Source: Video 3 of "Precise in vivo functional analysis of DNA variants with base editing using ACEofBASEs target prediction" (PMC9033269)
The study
The authors inject base editor mRNA and guide RNAs into one-cell fish embryos (medaka and zebrafish) to change single DNA bases, and look for effects of the changes in the injected embryos themselves.

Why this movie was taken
It belongs to the experiments on kcnh6a, the medaka gene for the cardiac potassium channel ERG. The adenine base editor ABE8e was used to install the missense mutation R512G, which removes one positive charge from the channel's S4 voltage sensor. Two panels of living medaka embryos, in transmitted-light colour with no fluorescent marker shown: left labelled "normal", right labelled "cardiac", the authors' name for a phenotype class. The paper scores these embryos at 4 days post fertilization; the stage is not stated for the movie, nor whether the "normal" embryo is an injected control. The printed clock runs from 00:00 to 09:55 seconds, apparently about 10 s of real time. Scale bar 400 µm.

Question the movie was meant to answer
How do the form and beating of the heart compare between the two embryos?

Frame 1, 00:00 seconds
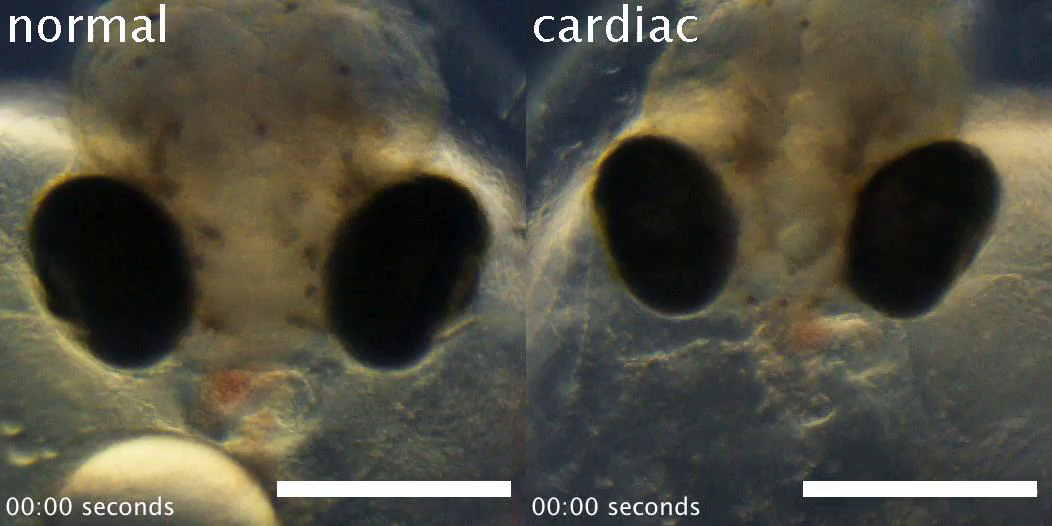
Each embryo's heart lies just in front of the head, over the yolk, and the haemoglobin in its red cells makes the blood visible without a label. The fish heart at these stages is two pumps in series: the atrium fills from the veins and contracts, then the electrical wave is delayed at the canal between the chambers before the ventricle fires and ejects. Each beat must also end: ERG channels carry the potassium current that repolarises the muscle cells so they can relax, refill and fire again. R512G takes a charge from the S4 helix that senses voltage, so it probably disturbs channel gating. In zebrafish, loss of this channel prolongs the action potential, so the ventricle follows only every second atrial beat or falls silent.

In the normal embryo, a dense pool of blood sits beside a paler, blood-tinged region bounded by a curved wall, consistent with two looped chambers lying side by side. The cardiac embryo holds only a small patch of blood close under the head, among thin, irregular strands, with no clear second chamber. Both embryos have well-formed, pigmented eyes, so head development has not failed grossly. One instant cannot separate a malformed heart from one caught at a different phase; rhythm needs the next frames.

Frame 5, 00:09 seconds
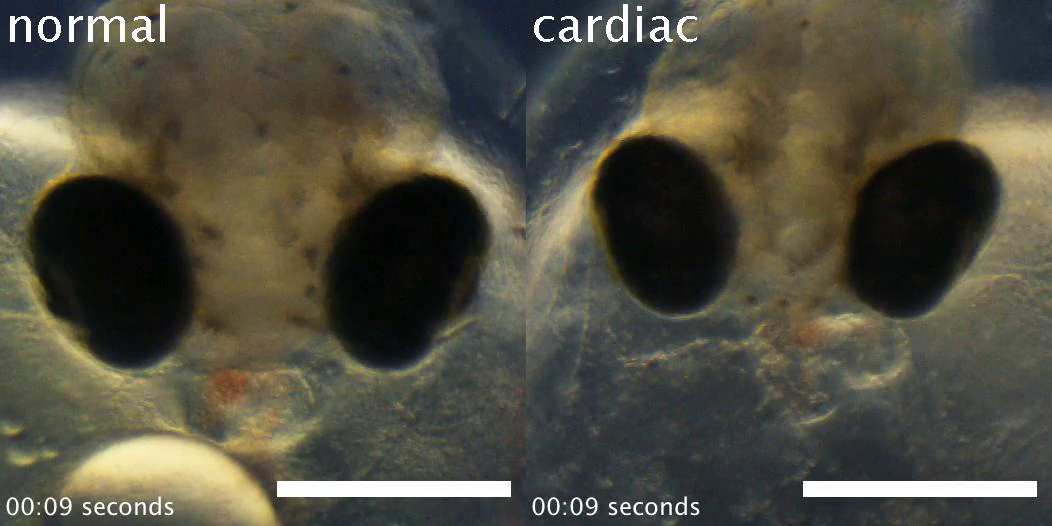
Both hearts move within this interval, which lasts about 0.15 s if the clock's last two digits are sixtieths of a second, a fraction of one beat. In the cardiac embryo, the wall of a thin, pale chamber beside the blood patch swings into a smooth, rounded arc, so this heart does have a second compartment and part of it is mobile. The rounding probably reflects the chamber filling, though a tilt as its neighbour contracts could look similar. A faint tinge of blood shows in its head-side part while it is open, far weaker than in the patch, so at most a little blood accompanies the motion.

In the normal embryo, the paler chamber's tightly curved wall begins to loosen and broaden, as muscle relaxing after a contraction would, while blood lies at its yolk side and the dense pool beside it persists. A mobile chamber argues against complete cardiac standstill, but cannot show whether both chambers beat, or at what ratio.

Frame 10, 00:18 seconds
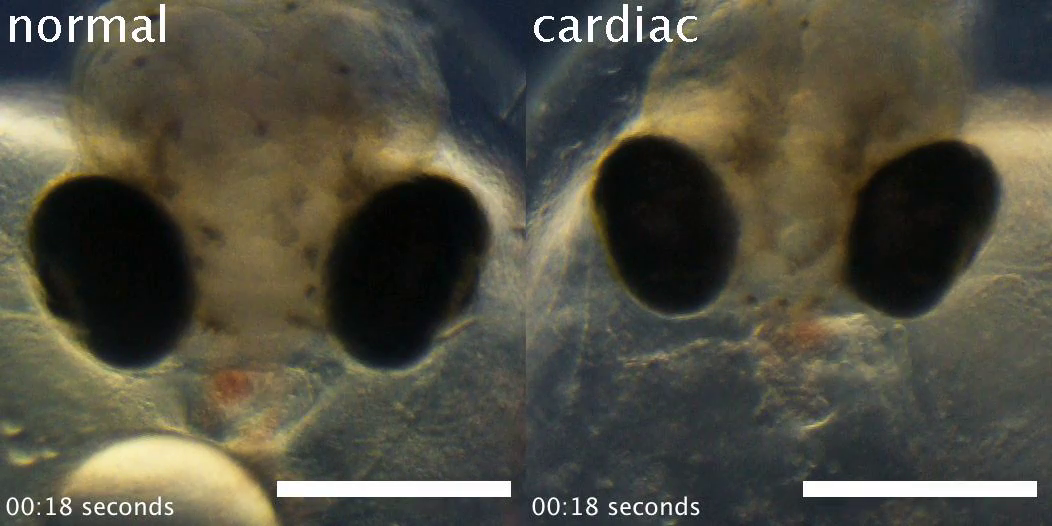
The mobile chamber in the cardiac embryo now appears to contract. Its broad rounded wall draws in to a smaller ring with a second outline inside it, then loses its round shape by the end of the interval. A double outline would fit a muscle wall thickening around a narrowing lumen, and this inward movement supports reading the earlier rounding as filling. Tilting out of focus could explain part of the loss. The faint tinge of blood fades as the wall draws in, while the neighbouring patch stays in place, so this shortening probably expels a little blood at most, by a route that cannot be followed.

The normal heart is still in its slow phase. The paler chamber's curved wall softens and spreads and the blood streak at its yolk side persists, as expected of a relaxing chamber that has not yet filled, while the adjoining pool stays dense. No blood changes places between the two. The cardiac heart muscle can therefore still shorten and relax, but which chamber is moving, and whether its partner follows, remains unresolved.

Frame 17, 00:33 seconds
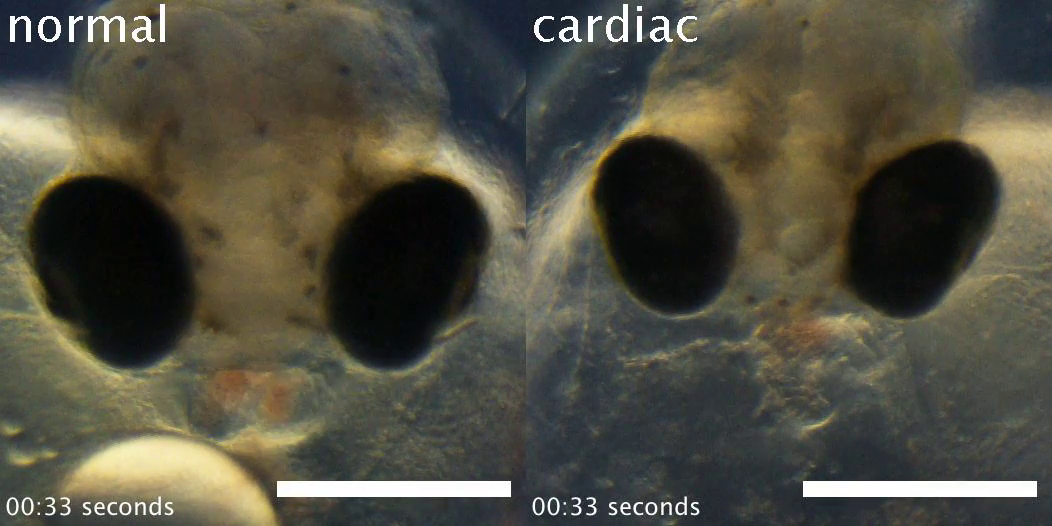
The normal heart now refills one chamber from its venous side. The dense pool holds for most of the interval while a streak of blood gathers on the yolk side of the paler chamber. In roughly the last 0.08 s the streak lifts off the yolk and its red cells appear inside that chamber, leaving the inlet paler behind them. Blood returning to a fish heart reaches the atrium first, so the paler chamber is probably the atrium and the pool the ventricle. The pool pales at the same moment, which would fit a ventricle completing its ejection while the atrium fills, though a shift as its neighbour swells could also thin it.

The cardiac heart barely changes over the same time. Its mobile chamber stays folded without regaining the rounded outline, and the blood patch stays where it was. Slow repolarisation through faulty ERG channels could prolong contraction this way, but a slack chamber waiting for blood, or one tilted out of focus, would look the same.

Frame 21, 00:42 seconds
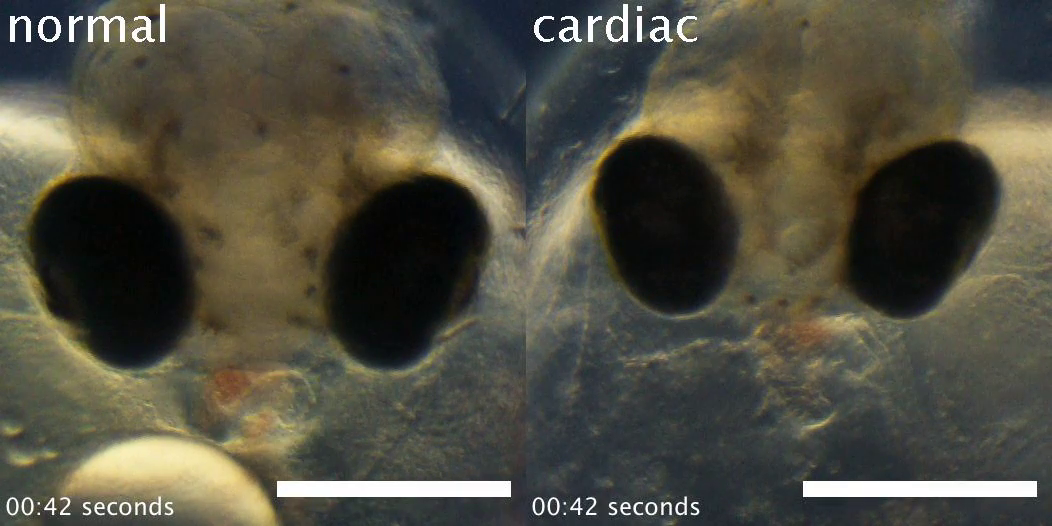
The normal heart passes its blood on: the probable atrium, just filled from the yolk side, contracts, and the ventricle refills. Red cells still occupy both compartments at 00:37. By 00:42 the pool is dense and compact again, while its neighbour is pale inside a tightly curved, partly doubled wall, and fresh blood already waits at its yolk side. Filling from the vein, then emptying as the next chamber fills, is the order expected of two chambers in series. The curved wall resembles that at the start of the movie, hinting at a beat of roughly 0.7 s.

The cardiac heart shows no matching exchange. Its chamber has now stayed folded for about 0.4 s and its blood patch is stationary. The normal atrium also spends most of its beat slowly refilling, so this pause need not mean that the muscle is held in contraction. Prolonged contraction, slow rhythm and poor filling all remain possible.

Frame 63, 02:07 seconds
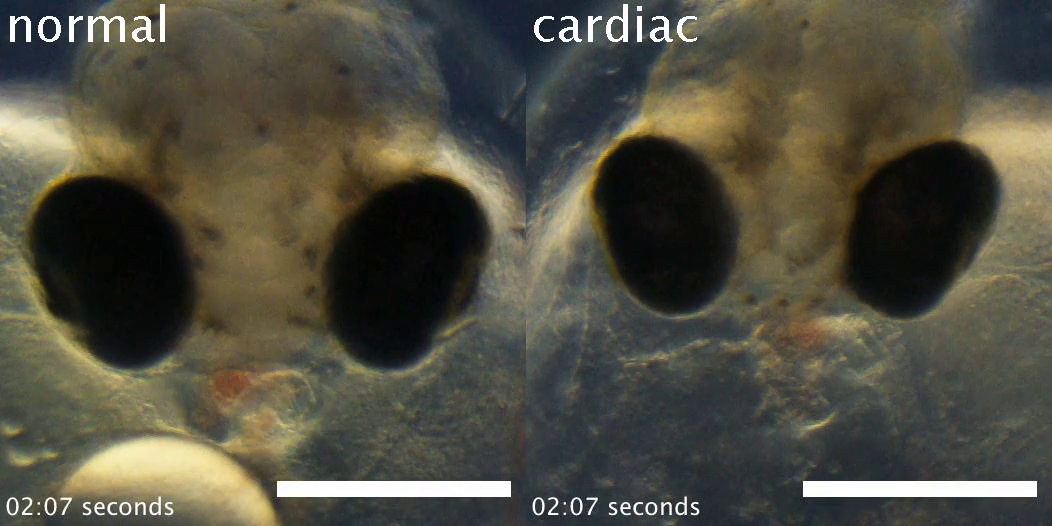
The normal heart repeats the same cycle. Its dense ventricular pool and pale, tightly curved atrium match at 00:42, 01:25 and 02:07, and blood fills the atrium around 01:16 and again around 01:55 before moving on. The beat is close to 0.7 s, or nearly 90 per minute, which agrees with published medaka hearts at 4 days (85.5 ± 3.3 per minute, PMC11346936). Such regularity means that excitation, repolarisation and refilling are completed each beat.

The cardiac heart's folded chamber opens too, and does so twice: it is rounded around 00:57 to 01:01 and again around 01:44 to 01:49, about 0.8 s apart, and folds after each. This argues against permanent contracture or standstill. Each opening brings a faint tinge of blood into its head-side part that is gone when it folds, while the dense patch barely moves. The chamber thus cycles with little blood. It lies on the same side of the patch as the normal atrium lies of its ventricle, so it is probably the atrium; a silent ventricle beside it would fit lost ERG repolarisation, but remains unproven.

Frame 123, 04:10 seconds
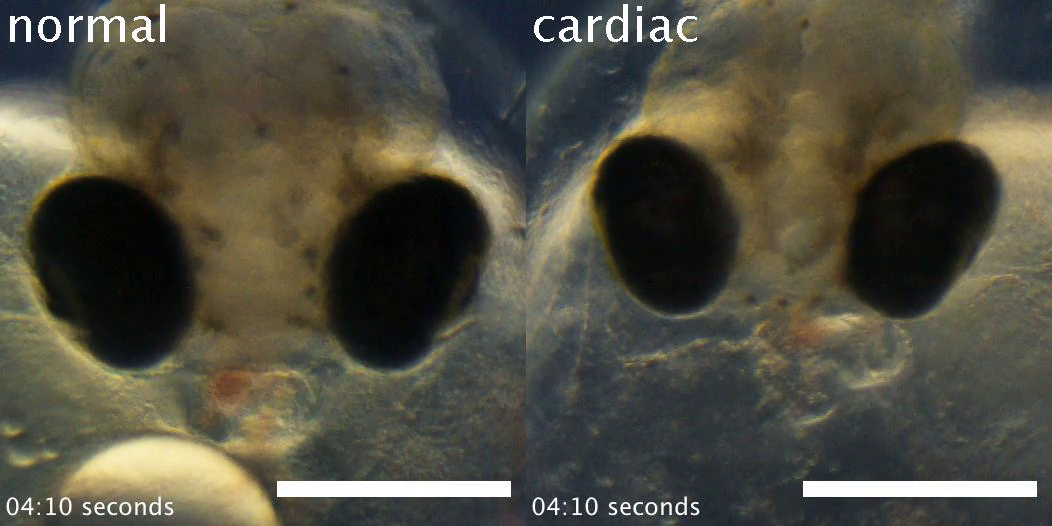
The normal heart keeps its rhythm, completing three beats. Blood enters the atrium near 02:38, 03:20 and 04:01 and has left it by 04:10, so the period is still roughly 0.7 s. In each beat the atrium contracts to a tight pale ring, then loosens and widens between about 03:37 and 03:51 while blood gathers at its yolk-side inlet; only then does the blood surge in, and within about 0.15 s the atrium contracts again and the ventricular pool darkens. In young medaka hearts a contraction wave starts at the atrial inflow (PMC11346936), so the surge is probably pushed by the inlet contracting just before the atrium.

The cardiac heart's mobile chamber also opens three times, near 02:34, 03:20 and 04:07, about 0.8 s apart. Each time it takes up a faint tinge of blood, then folds. The tissue around the blood patch is nudged by a few micrometres as the chamber opens, but shows no separate contraction after the chamber closes. This is what an atrium beating beside a silent partner would look like, though poor filling or abnormal shape could contribute.

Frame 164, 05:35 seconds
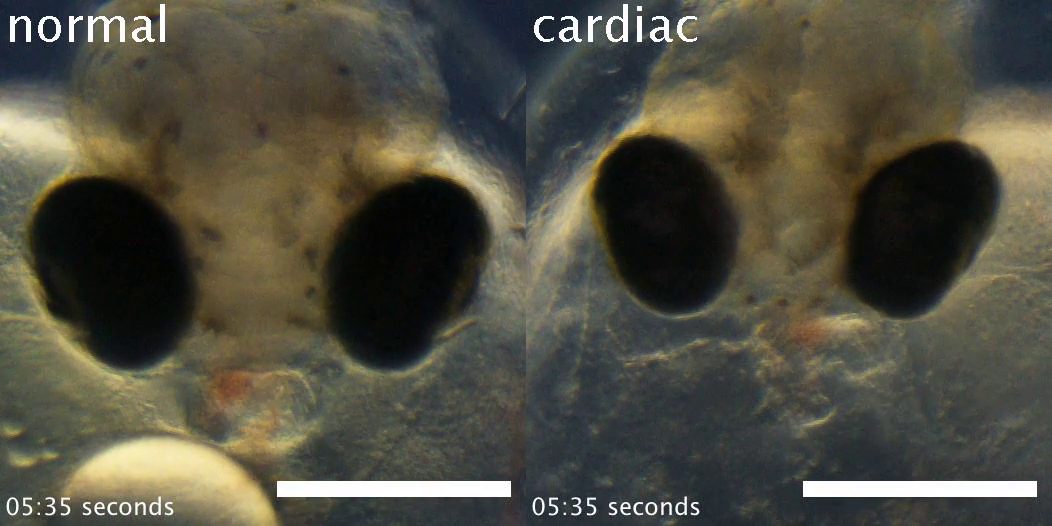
The cardiac heart's mobile chamber takes slightly longer over one cycle than the normal heart does. It is open at 04:52 and 04:57, folds by about 05:07, and stays folded until 05:31; by 05:35 it is widening again and a faint tinge of blood has returned. One cycle therefore lasts about 0.8 s, with the chamber folded for roughly half a second of it. Slow repolarisation could prolong contraction, but an underfilled atrium lying slack between beats, or a slightly slower pacemaker, would look alike. The blood patch again hardly moves, so the motion still carries little blood.

The normal heart's ventricular pool stays dense through 05:11 while the atrium widens; blood then surges from the yolk-side inlet into the atrium by 05:21, lingers to 05:25, and has left by 05:35, when the pool is dense again. The fillings around 04:41 and 05:23 are again about 0.7 s apart.

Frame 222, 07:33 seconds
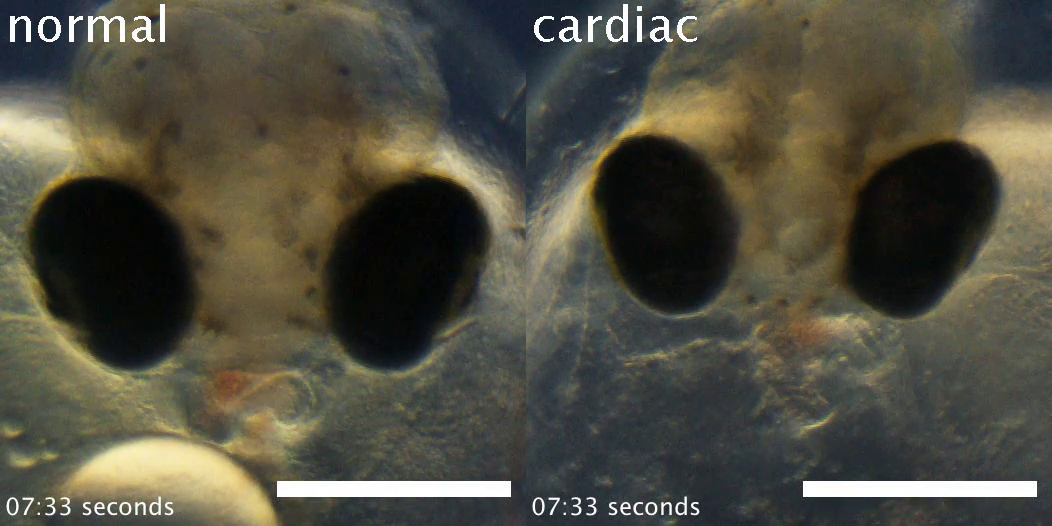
The normal heart still completes a full beat about every 0.7 s, so its conduction and repolarisation remain reliable. Its atrium is tightly curved and pale soon after 06:50, relaxes and widens over about 0.3 s while the ventricular pool stays dense, takes in blood from the yolk side around 07:19 to 07:24, and has emptied again by 07:33 as the pool darkens. Slow relaxation, late rapid filling and abrupt emptying fit an atrium charged from the veins and discharging into the ventricle.

The cardiac heart's mobile chamber opens near 05:43, 06:30 and 07:17, and is folded between, for example from 06:50 to about 07:05, before collapsing again by 07:33. The intervals stay close to 0.8 s, so its rhythm is regular and only slightly slower than normal; no beat is dropped. The failure that persists is of transport: the dense blood patch stays under the head, and only a faint tinge enters the chamber at each opening and leaves as it folds. Altered ERG could silence or weaken its partner, but poor filling or a malformed heart remain possible.

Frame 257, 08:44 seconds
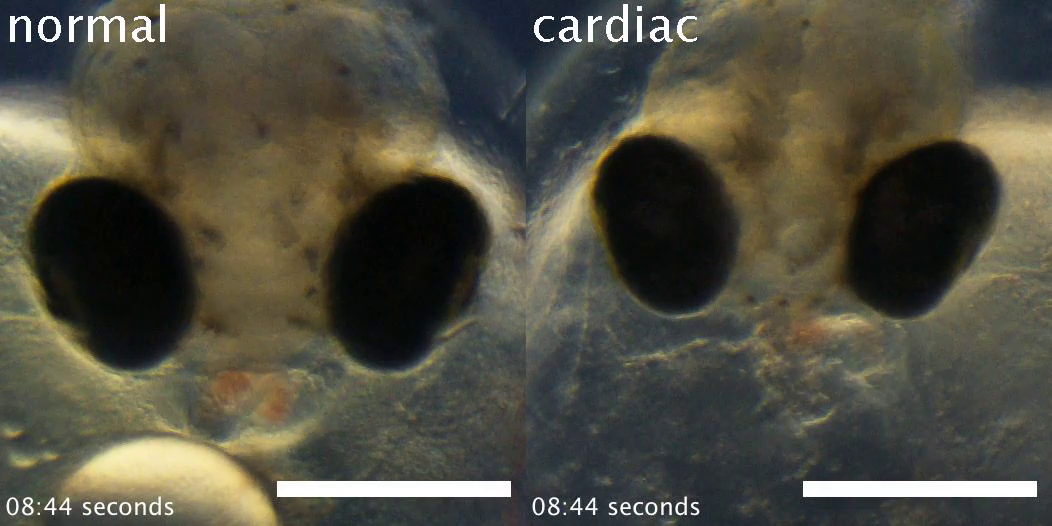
The cardiac heart's mobile chamber beats only a little more slowly than the normal heart, so its main failure is in moving blood. The chamber is collapsed at 07:33, rounded at about 08:02 to 08:06, folded again soon after, and widening once more at 08:44. Together with earlier openings this gives a steady cycle of about 0.8 s, against 0.7 s in the normal heart. That argues against an erratic pacemaker or failed relaxation in this chamber. If it is the atrium, as its position suggests, its muscle recovers from each beat while the ventricle beside it stays silent or weak. In zebrafish embryos lacking functional ERG the ventricle is silent and looks collapsed while the atrium keeps working (PMC3504466). A faint tinge of blood comes with each opening, but the dense patch barely shifts.

The normal heart completes one beat: blood enters the atrium at 08:01, has largely left after 08:11, and enters again at 08:44. The ventricular pool pales as the atrium fills, is dense again by about 08:16, and stays so while the atrium relaxes.

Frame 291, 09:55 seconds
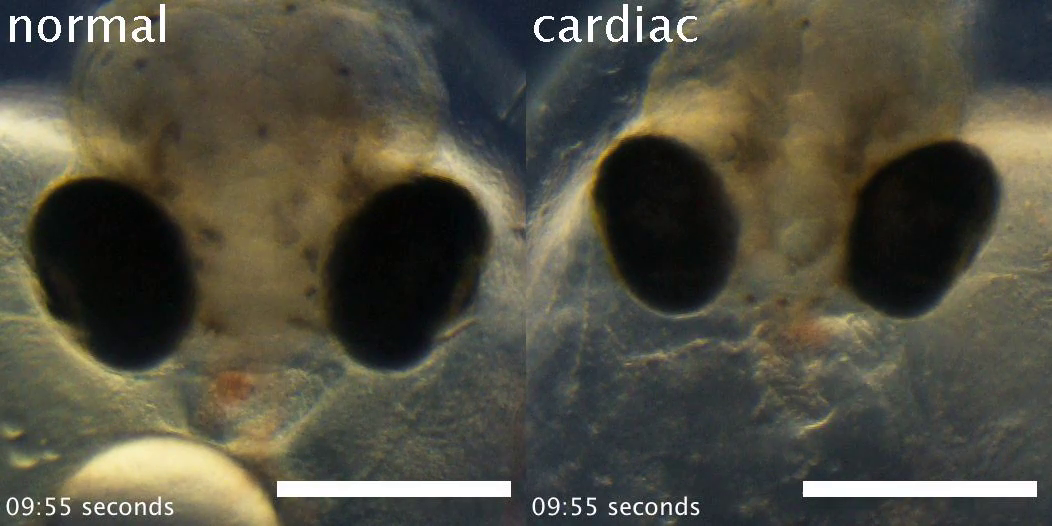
The two hearts differ far more in how much blood they move than in how often their muscle moves. In the normal heart, the streak at the yolk-side inlet strengthens at 09:17, its blood occupies the atrium from 09:22 to 09:31, and by 09:36 the atrium has contracted to a tight, doubled curve beside a dense ventricular pool. The atrium then relaxes over roughly 0.3 s. Fillings near 08:44 and 09:25 again lie about 0.7 s apart. The order of inlet, atrium and ventricle makes these identities probable, though no chamber marker confirms them.

The cardiac heart's mobile chamber opens near 08:51 and again near 09:38, each time with a faint tinge of blood, and is folded by 09:50, fitting its roughly 0.8 s cycle. Its dense patch stays put. One chamber, probably the atrium, thus still relaxes each beat, while its partner, perhaps a ventricle silenced by altered ERG, shows no contraction of its own. Abnormal shape or poor filling could contribute, and the movie cannot show the action potential or link this embryo's defect to R512G.

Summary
A fish heart moves blood only if two chambers contract in sequence and each repolarises in time to refill. The normal heart does this throughout. Blood gathers at the yolk-side inlet, surges into the paler chamber, probably the atrium (both chambers hold blood at 00:33), and passes into the dense pool, probably the ventricle, as the atrium contracts to a tight ring (02:07, 07:33). Its beats are evenly spaced, with a period of 0.68 s or 88 per minute, close to published medaka hearts at 4 days (85.5 ± 3.3, PMC11346936). Conduction and recovery therefore succeed every beat.

The cardiac heart is not arrested. One pale chamber opens and folds regularly every 0.79 s (76 per minute), for example open near 07:17, collapsed by 07:33, open by 09:38 and collapsed by 09:50. At every opening a faint tinge of blood enters it, about half the change seen in the normal atrium, and is gone as it folds. The dense patch under the head stays in place throughout, and the tissue around it makes no contraction of its own after the chamber's. Altered ERG could cause this, but the movie shows neither channel activity nor genotype.

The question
The movie answers most of it. The normal heart moves blood from inlet to atrium to ventricle every beat; the cardiac heart keeps a dense, nearly stationary patch among thin strands beside one mobile, poorly filled chamber. Rate differs modestly, 76 against 88 per minute, and both rhythms are regular. Form differs too, but faint outlines prevent measuring chamber size or looping. The moving chamber lies where the normal atrium does, so a beating atrium beside a silent ventricle is the likeliest reading. No sign of a ventricle beating at half rate appears, though weak contraction hidden by the head cannot be excluded. One embryo per class, with no stated genotype or control status, cannot show that R512G caused the difference.

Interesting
1. The cardiac heart's probable atrium cycles while its partner does not follow. In zebrafish, loss of ERG function leaves the ventricle silent and collapsed while the atrium works (PMC3504466), and the authors describe ventricular asystole with altered heart shape for a stop codon in the same medaka gene (their Video 2). The resemblance suggests loss of function, although a voltage-sensor mutation in zebrafish ERG has instead caused gain of function (PMC3504466). Voltage or calcium imaging with a chamber-specific reporter would decide.

2. The normal atrium relaxes for about 0.4 s while blood gathers at its inlet, then fills in about 0.1 s and contracts soon after. That suggests the inlet contracts first and primes the atrium, as a wave starting at the venous end would. Confidence is moderate. High-speed tracking of red cells, with chamber markers, would test it.

3. The cardiac heart's small reddening at each opening may be blood rocking to and fro rather than flowing through, since the patch pales very slightly at the same moment. Whether the thin, strand-like form is a collapsed ventricle, and whether absent flow or load caused it, is a guess from one view. Imaging embryos before and after failure begins, and comparing them with pharmacologically stopped hearts, would separate cause from consequence.

